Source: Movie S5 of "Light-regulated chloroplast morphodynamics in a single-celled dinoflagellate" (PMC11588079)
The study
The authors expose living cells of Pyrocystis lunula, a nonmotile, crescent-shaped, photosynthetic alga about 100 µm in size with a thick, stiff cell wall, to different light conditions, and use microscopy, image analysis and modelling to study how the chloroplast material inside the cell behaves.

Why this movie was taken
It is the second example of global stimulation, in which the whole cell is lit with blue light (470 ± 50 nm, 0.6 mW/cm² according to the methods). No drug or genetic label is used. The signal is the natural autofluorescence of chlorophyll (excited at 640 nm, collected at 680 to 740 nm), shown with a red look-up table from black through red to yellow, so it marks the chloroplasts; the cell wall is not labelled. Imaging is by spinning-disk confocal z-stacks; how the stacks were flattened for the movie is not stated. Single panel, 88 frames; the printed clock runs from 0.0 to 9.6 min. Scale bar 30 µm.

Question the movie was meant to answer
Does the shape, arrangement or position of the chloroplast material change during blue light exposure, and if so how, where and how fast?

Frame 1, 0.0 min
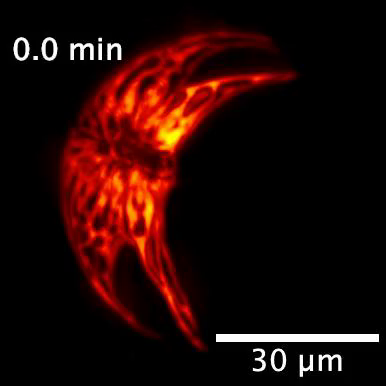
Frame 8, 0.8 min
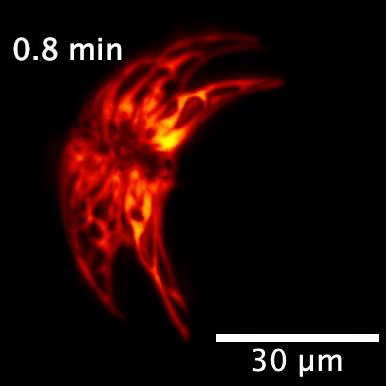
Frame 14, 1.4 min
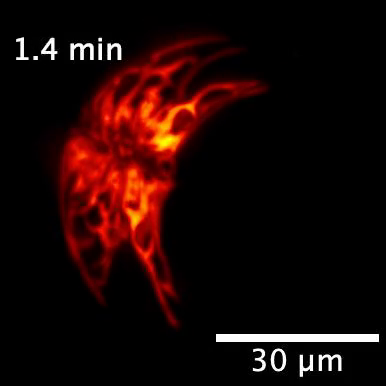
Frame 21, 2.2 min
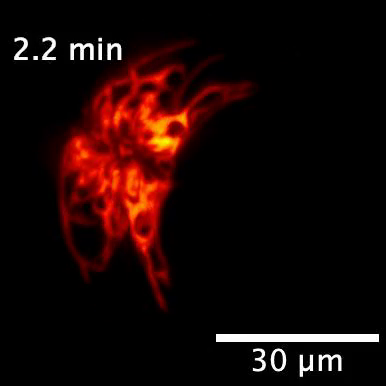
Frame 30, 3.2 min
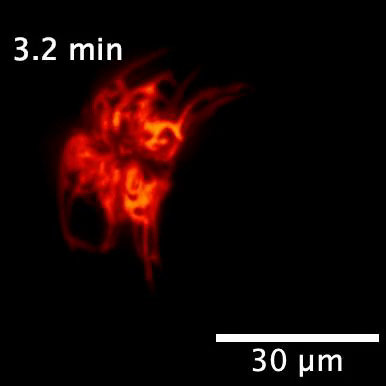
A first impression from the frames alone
The network shortens by more than half along the cell without widening across it. Seen: the long extent falls from 55 to 60 µm to about 22 to 23 µm, while width across the middle does not increase in projection. Many gaps close, and outer strands are carried in largely whole. Inference: a perforated, foldable mesh lets material compact into its own gaps, like a mechanical metamaterial with unusual lateral response, so the rigid wall does not block withdrawal. Depth is hidden by the projection.

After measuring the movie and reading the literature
Algal chloroplast net shortens without bulging sideways
In blue light the net-like chloroplast of a crescent-shaped alga drew in to about a third of its length without clearly widening across the cell (3 of 3 cells measured), which its own authors had already reported and likened to auxetic materials.

What cannot be tested comes first: these movies are flattened, so thickening in depth is hidden, and no network without gaps is available for comparison. The claim that a foldable mesh is what permits withdrawal is therefore an inference.

What is seen is solid. In Movie S5 the chloroplast net of Pyrocystis lunula draws in from both horns, from 58.7 to 21.2 µm along the cell, or 55.5 to 20.2 µm when the threshold follows brightness. The waist does not widen: 20.3 to 17.9 µm, or 19.8 to 16.2 µm by strand edges. Central patches keep about two thirds of their length and nine tenths of their width, and the tracker returned imposed contractions correctly in 6 of 6 synthetic tests, which covers smooth contraction only.

By brightness-following measures 3 of 3 cells shorten without widening. Narrowing is clear in only 2 of 3. In S4 the waist is unchanged (38.5 to 38.1 µm; 37.4 to 37.5 µm), and at two fixed thresholds it widens by about 4% and 26% as that cell's display brightens. In S6 it falls from 37.4 to 28.0 µm and partly recovers in red light, but that cell dims, so the size of the change is uncertain.

One check weakens the first reader's inference. In transmitted light, where the wall can be seen, the chloroplast already reaches or nearly reaches the wall at the middle in the 2 of 2 strongly contracting cells, as in Fig. 1A. A net that already fills the cell has little room to widen, so failing to do so is not by itself proof of unusual mechanics. Tracked patches shrinking across by 2-10% are better evidence, though depth and transport along strands remain open. The organelle pulls itself in, with actin needed, so the strain ratio describes movement, not a passive material. Gaps also do not simply close: some open first.

The finding belongs to the source paper. Its abstract and Results, citing Movies S4-S6, describe auxetic-like buckling into the space between strands under wall confinement. Its supplement states negligible perpendicular strain from the same movies and builds a uniaxial model on it. Figures 2 and 3 show gap closure, edge shortening and node speeds; the authors themselves ask for more study of the analogy. Buckling-driven auxetic fibre networks are known outside biology. What remains is a numerical footnote: the waist widths and central strains. The deciding test is thickness from the original stacks.

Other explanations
1. The wall forbids widening. Checked in S1, where the wall is visible: in the 2 of 2 strongly contracting cells the chloroplast already reaches or nearly reaches the wall at the middle before contraction (by eye); Fig. 1A looks the same at 0 and 10 min. So 'does not widen' is at least partly imposed and is weak evidence for an unusual lateral response. Against it as the whole story: tracked patches narrow by 2-10%, and the waist narrows in 2 of 3 cells. About 75% likely to contribute. The wall is not visible in S4-S6.
2. Thickening in depth compensates: hidden, not excluded; about 40% in part.
3. Transport of strand material into the core rather than folding of a mesh: strands follow their own tracks and some thicken; about 60% to contribute.
4. Dimming or threshold effect: rejected for length (four thresholds); may explain much of the waist narrowing in S6 and some in S5, and explains why S4 appears to widen at fixed threshold.
5. Drift: unlikely in S5, as one waist edge stays within 0.3 µm.

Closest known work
PMC11588079 (opened): the source paper, with the same movie, observation and metamaterial reading. Left over: only the waist widths, central lateral strains, and the check that the net already fills the cell width.
PMC6961253 (opened): random fibre networks strongly auxetic through buckling; similar physics, but electrospun fibres under tension with out-of-plane expansion, not a living contracting organelle.
PMC8791937 (abstract only): simulated hyper-auxetic polymer networks.

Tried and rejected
Bounding boxes: mask cut the lower tip and clock text set limits. Overall width across the axis (37.2 to 20.4 µm): includes the curved horns, so not lateral strain. Minimum Feret diameter and solidity: contaminated by stray pixels. Brightness as thickness: rejected. Patch tracking at the tips: rejected. A check stopped on an error after one threshold, a check's output was cut short, and a check returned nothing; a check is the repeat of a check. A one-row transmitted-light profile was printed, but the wall judgement is by eye.

